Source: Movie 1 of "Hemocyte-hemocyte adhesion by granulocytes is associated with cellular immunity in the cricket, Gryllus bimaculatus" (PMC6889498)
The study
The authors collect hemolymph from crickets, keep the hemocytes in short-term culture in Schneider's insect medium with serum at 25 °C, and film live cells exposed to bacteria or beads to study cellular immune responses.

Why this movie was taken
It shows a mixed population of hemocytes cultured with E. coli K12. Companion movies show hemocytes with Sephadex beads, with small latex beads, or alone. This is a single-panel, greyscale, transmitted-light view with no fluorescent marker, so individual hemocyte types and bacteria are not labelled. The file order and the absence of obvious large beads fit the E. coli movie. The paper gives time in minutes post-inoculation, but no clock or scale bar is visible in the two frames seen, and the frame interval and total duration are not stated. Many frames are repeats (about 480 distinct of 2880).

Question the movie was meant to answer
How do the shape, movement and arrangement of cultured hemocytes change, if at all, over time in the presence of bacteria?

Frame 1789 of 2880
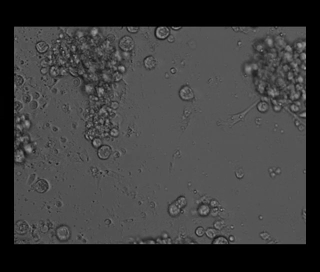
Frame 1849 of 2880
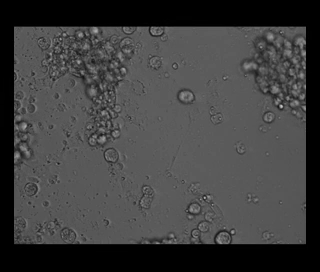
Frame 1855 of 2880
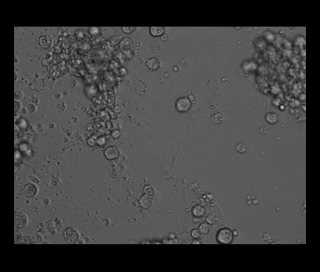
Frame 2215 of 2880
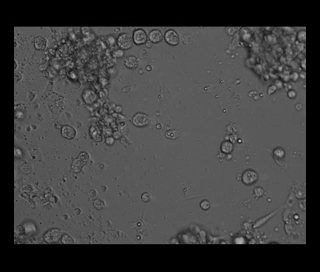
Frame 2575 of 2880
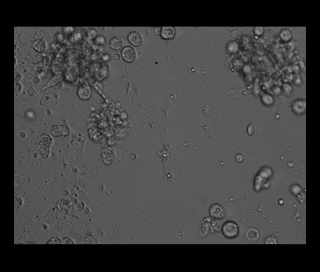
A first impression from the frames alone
A hemocyte column recoils, rounds into a lobe and necks to a thin stalk that then persists without pinching off. Seen: a broad column (1725-1889) shortens and shifts toward the mass (1971), then a rounded lobe separates across a narrowing neck (2053-2215). The neck becomes a thin beaded stalk by 2300-2382 and still holds the lobe at 2875. Known: cohesive cell aggregates can behave like viscoelastic droplets. Inference: a plain liquid neck would be expected to break or reabsorb, so its arrest suggests a load-bearing core of stretched cells, actin cables or clot-like matrix. This partial reversal of fusion is not explained by a simple picture of progressive nodule growth.

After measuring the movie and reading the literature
Two blood-cell clumps stay joined by a thread
In one film of cricket blood cells, a small clump joined to a bigger one by a thick column of cells snaps inward, then rounds up and stays tied to it by a thread about one cell wide that shortens but does not break before the film ends.

What is not tested comes first: nothing here shows what the thread is made of, whether it carries load, or why the neck forms. The count is one event in one E. coli movie; none of the three companion movies shows a persistent stalk.

The event itself is real. A column of cricket blood cells about 30 pixels wide hangs from a large aggregate until frame 2040, narrows to about 24 by 2200 and to 8-9 after 2280. The thread then stays 4-6 pixels between its dark edges, one cell wide or less, to the last frame. There are no cuts, and the background is nearly still while the thread exists.

The recoil is sharper than the first reader said. Between frames 1951 and 1956 the tip jumps about 12 pixels while the loose cell and debris below it stay put. This looks like a stretched column letting go of the dish, an inference. Afterwards the neck stretches again: tracked neck points spread from a 19-pixel band to 34 pixels by 2301, while 112 of 117 lobe points stay in the lobe. Late on, the free thread shortens from 21-25 pixels to 11 (hand-set ends), so slow reabsorption is possible and the film simply ends.

Looking back, a separate lower cluster is present at frame 901 and joins the mass through a thin sheet at 1191-1641. Its points stay at the lower end to 1851 (87 of 88). I therefore think the lobe is that old cluster, so the merger was partial. Two results go against this. The column had no measurable neck at 1661-2040. And tracking through the recoil mostly failed, 19 of 36 lower and 12 of 30 upper points, though a control cell was followed in 13 of 13. Two bright corner cells look continuous by eye, which is suggestive only.

The first reader's liquid-neck argument is weak: a tether this thin is not a continuum liquid, so its survival needs no special core. The lobe may also be held by the dish. Persistence is no rule either: in the latex-bead movie the one bridge followed closely parts near 2471-2481.

The source paper pictures column and thread in Fig 2A-5 and A-6, with an arrowhead on the thread, and says nets drew the groups into one cluster. It does not report the snap or the necking; Fig 3 adds nothing on this. Fibres linking hemocytes are known in silkworm, and shrinking necks in young compacting spheroids are known. What remains new is the time course of one event.

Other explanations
(1) Arrested liquid-like neck with a load-bearing actin or clot core (first reader). For: thread width plateaus at 4-5 px; no neck was present at 1661-2040, so a merged column is possible; the snap at 1951-1956 shows stored tension in the column. Against: the snap precedes the thread and says nothing of load on it; a cell-wide tether cannot be treated as a continuum neck. About 0.15.
(2) Lobe held by its own adhesion to the dish with the thread slack. For: cluster was spread on the dish with filaments at 1066-1356; after the recoil the neck stretched again, 2051-2301, which needs something holding or pulling the lobe; thread looks curved at 2381-2461. Against: lobe moved 8 px at 2291-2611 over a still background, so it is not rigidly pinned. Not excluded; about 0.4 as a contributing factor. This was the first reader's own refuting condition.
(3) Extracellular DNA or protein net, as the source paper labels it. For: hemocytin fibres tether silkworm hemocytes. Against: cell-like beads along the thread. About 0.15 as sole material.
(4) Thick out-of-focus connection. Against: clear background both sides of the thread after 2256; no z-stack. About 0.05.
(5) Drift or splice artefact. Against: checks. Under 0.03.

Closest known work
Nearest: PMC6889498 (source, opened): pictures and arrows the same event as nets pulling groups together. What is left as new is only the time course: one-step recoil, neck stretch, cell-wide thread that shortens without breaking, n = 1. PMC4015701 (opened, passages): hemocytin-containing fibres connect silkworm hemocytes and nodule-like aggregates; fixed cells, no necking. PMC10321396 (opened, passages): review, first-stage nodules as hemocytes tethered by hemocytin; no neck dynamics. PMC7387529 (opened, passages): spheroid fusion departs from the liquid-drop model, and in young compacting spheroids the neck radius shrinks with time; same principle, other cells, no thread. PMC8713890 (abstract only): sea cucumber coelomocytes aggregate on glass; no stalk. Eight limited searches of open papers found no hemocyte aggregate necking to a persistent stalk.

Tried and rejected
Widest-path neck width and straight scan axis jumped or hit zero because a round cell touches the neck and the stalk is curved; replaced by checks. Bright-core half-width (1.2-1.7 px) is below useful resolution. Automatic cell-size calibration failed. Lobe roundness could not be segmented before 2211 or after about 2750, so no rounding time course is claimed; within range the axis ratio falls rather than rises. Cumulative phase-correlation drift disagreed with patch matching and was dropped. First tracker failed across 1851-2051 even on its control cell (2 of 14); the wider search recovered the control (13 of 13) but not the column. My earlier statement that merging was incomplete throughout is withdrawn: no neck was measurable at 1661-2040. Real frame interval not recoverable; the caption calls labels such as 47:00 minutes.

